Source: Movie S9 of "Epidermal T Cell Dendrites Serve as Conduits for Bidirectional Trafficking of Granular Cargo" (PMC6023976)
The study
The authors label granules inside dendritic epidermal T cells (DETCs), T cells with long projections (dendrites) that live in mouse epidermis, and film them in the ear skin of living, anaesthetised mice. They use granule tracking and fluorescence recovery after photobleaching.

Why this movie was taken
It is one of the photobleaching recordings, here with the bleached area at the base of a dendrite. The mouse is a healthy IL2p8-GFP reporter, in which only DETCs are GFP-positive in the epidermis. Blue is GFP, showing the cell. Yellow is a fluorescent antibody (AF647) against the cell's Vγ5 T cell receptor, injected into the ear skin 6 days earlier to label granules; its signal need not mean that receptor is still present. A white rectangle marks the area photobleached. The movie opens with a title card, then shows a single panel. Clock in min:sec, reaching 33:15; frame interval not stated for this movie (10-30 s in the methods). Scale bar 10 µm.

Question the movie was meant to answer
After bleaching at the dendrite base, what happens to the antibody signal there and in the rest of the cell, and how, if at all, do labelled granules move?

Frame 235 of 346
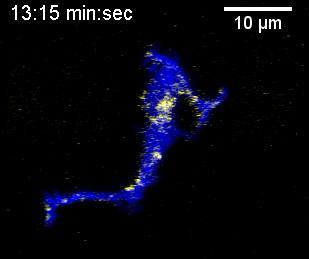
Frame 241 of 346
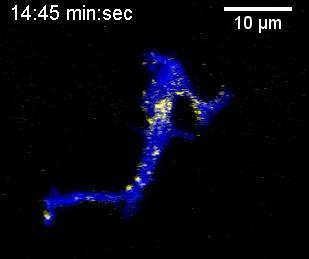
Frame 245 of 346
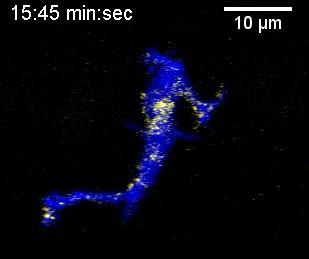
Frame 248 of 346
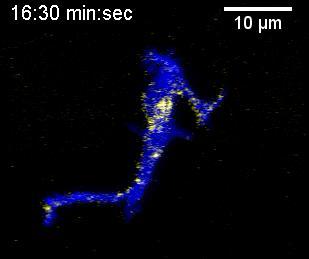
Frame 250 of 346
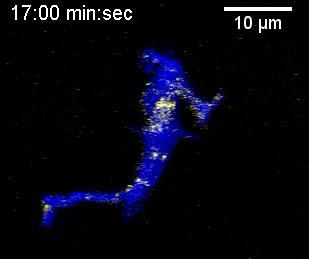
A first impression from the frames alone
Fast directed granule runs in both directions along one dendrite, beside granules that only jostle. Seen across the sampled images and notes: one compact spot runs about 7 µm outward from near the bend between 10:45 and 12:15. The bright granule held near the bend then leaves after 19:30, is partway along the shaft at 19:45, and stops nearly 4 µm closer to the body by about 21:00, while the bend loses label. Neighbouring granules stay within 1–2 µm. Known: kinesins and dynein carry lysosomes in opposite directions on microtubules. Inference: these granules switch between a tethered and a motor-driven state, so dendrites of a resident T cell have two-way cargo traffic even in healthy skin. The switch after about 16 minutes of holding is unexplained.

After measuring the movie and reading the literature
Granule waits, then moves along T-cell dendrite
In one skin-resident T cell, a labelled spot stayed at one place in a long projection for at least 8 and probably 16 minutes and then moved nearly 4 micrometres towards the cell body in 90 seconds; an outward run is less certain, and two-way granule traffic is already the source paper's main conclusion.

Dendritic epidermal T cells carry antibody-labelled granules in long projections. The first reader saw one spot run outward, another wait and then run inward, and neighbours only jostle. One inward run of one is real, in one dendrite. The outward run is not secured. Two-way traffic in general is the paper's own conclusion.

First, what failed or is missing. No motor or microtubule test exists, and 15 s sampling is coarse. Confinement during the wait has no valid displacement measurement: the fixed-window tracker could not follow the visible run, and the linked tracker swaps between two neighbouring spots. A run scan gave high scores in control directions too.

What is seen survives a simpler test. A bright peak occupies the place 16.2-17.2 µm from the tip in 65 of 67 frames up to 19:30, and in 4 of 55 afterwards. In the next 90 s a spot passes through 17.7, 18.1, 19.1 and 20.1 µm and settles at 20.3 µm. Loss at the origin and gain at the destination form the largest exchange among 98 times tested. Mean speed is 2.4 µm/min. The place was held for 16 minutes. That a single granule held it is reasonable for the last 8, when two separate bend spots are visible, and uncertain before. The run stops about 2 µm outside the strongly bleached zone.

Outward, spots at 9, 8, 6 and 5 µm suggest about 4 µm of travel. Seven requires a jump from 12.4 µm while a spot remains there, and shuffled movies do as well in 2 of 30 trials.

The simplest reading is stop-and-go lysosome transport. Tether, tracks and motors are inference, and so is any trigger: a second spot seemed to approach before release, but this may be a tracker swap. None of four other movies shows a clear repeat; two are too short, one was only viewed, and S7's outward movement goes with dendrite growth.

The paper cites this movie as a test of retrograde movement, plots speeds that include this one, and describes jumping movement, processive runs probably driven by motors, and confined end clusters. It gives no dwell analysis. In neurons, lysosomes stall at actin patches with myosin Va as a tether. What remains new is one dwell-and-run event, of modest interest.

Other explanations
1) Unrelated granules brightening in turn. Inward: about 8%; against it, origin and destination exchange signal at frame 260, 1st of 98. Outward: about 50%; two spots coexist in frame 226 and 2/30 shuffled movies do as well.
2) Diffusion with no motor: about 12% for the inward run. For: no valid MSD exists, and six steps are few. Against: near-monotonic travel with one 0.1 µm reversal.
3) Drift or dendrite movement: about 1%; drift at most 0.07 µm and the 21 µm neighbour stays.
4) Bleach damage releasing the granule: about 4%; release came about 16 min after the first post-bleach frame, outside the strongly bleached zone. No unbleached control was measured.
5) Trigger by a second granule, compatible with the best explanation: about 10%. The distal spot faded and its peak moved 15.2 to 16.8 µm in frames 252-258. Against: tracker swaps between these two spots give the same trace, and the 15 µm signal falls little at release (62 to 42, rank 33/98).

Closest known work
PMC6023976 (opened), nearest: same cell type, label and movie; two-way transport, jumping movement, long-lived confined end clusters. Left as new: only the dwell-then-run of one granule at mid-dendrite.
PMC6669925 (opened, passages): lysosomes in cultured neuron dendrites move both ways, pause or stay stationary for at least 1 min, and stop or reverse at F-actin patches; myosin Va is an active tether. Same kind of behaviour; differs in cell type, culture and tested mechanism.
PMC12937800 (opened, passages): cargo alternates runs and long pauses, and pauses are argued to be motor-driven; a rival to a passive tether.
PMC10662051 (abstract only): purified dynein and kinesin-3 on vesicles reproduce runs, pauses and reversals.
PMC9452499 (abstract only): ARL8 effectors balance bidirectional lysosome transport.
PMC8316374 (abstract only): SNX19 tethers endolysosomes to the ER and lowers their motility.
Five searches were made; the two aimed at epidermal T cells returned no other study of their granule transport.

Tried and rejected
Drift or repeated frames as the cause: rejected. Fixed-radius MSD: withdrawn, as it could not follow the visible run. Linked-track MSD: withdrawn because of swaps between bend spots. Normalised run scan: did not select either reported run in S9 and gave marginal hits in S6-S8 that can link crowded spots. Raw movie-wide scan: its best inward window starts at frame 257 (0/30 shuffles), but reverse-direction controls in both segments were also 0/30, so its p-values do not prove a run. S7's outward cluster: not a repeat, the dendrite was lengthening.

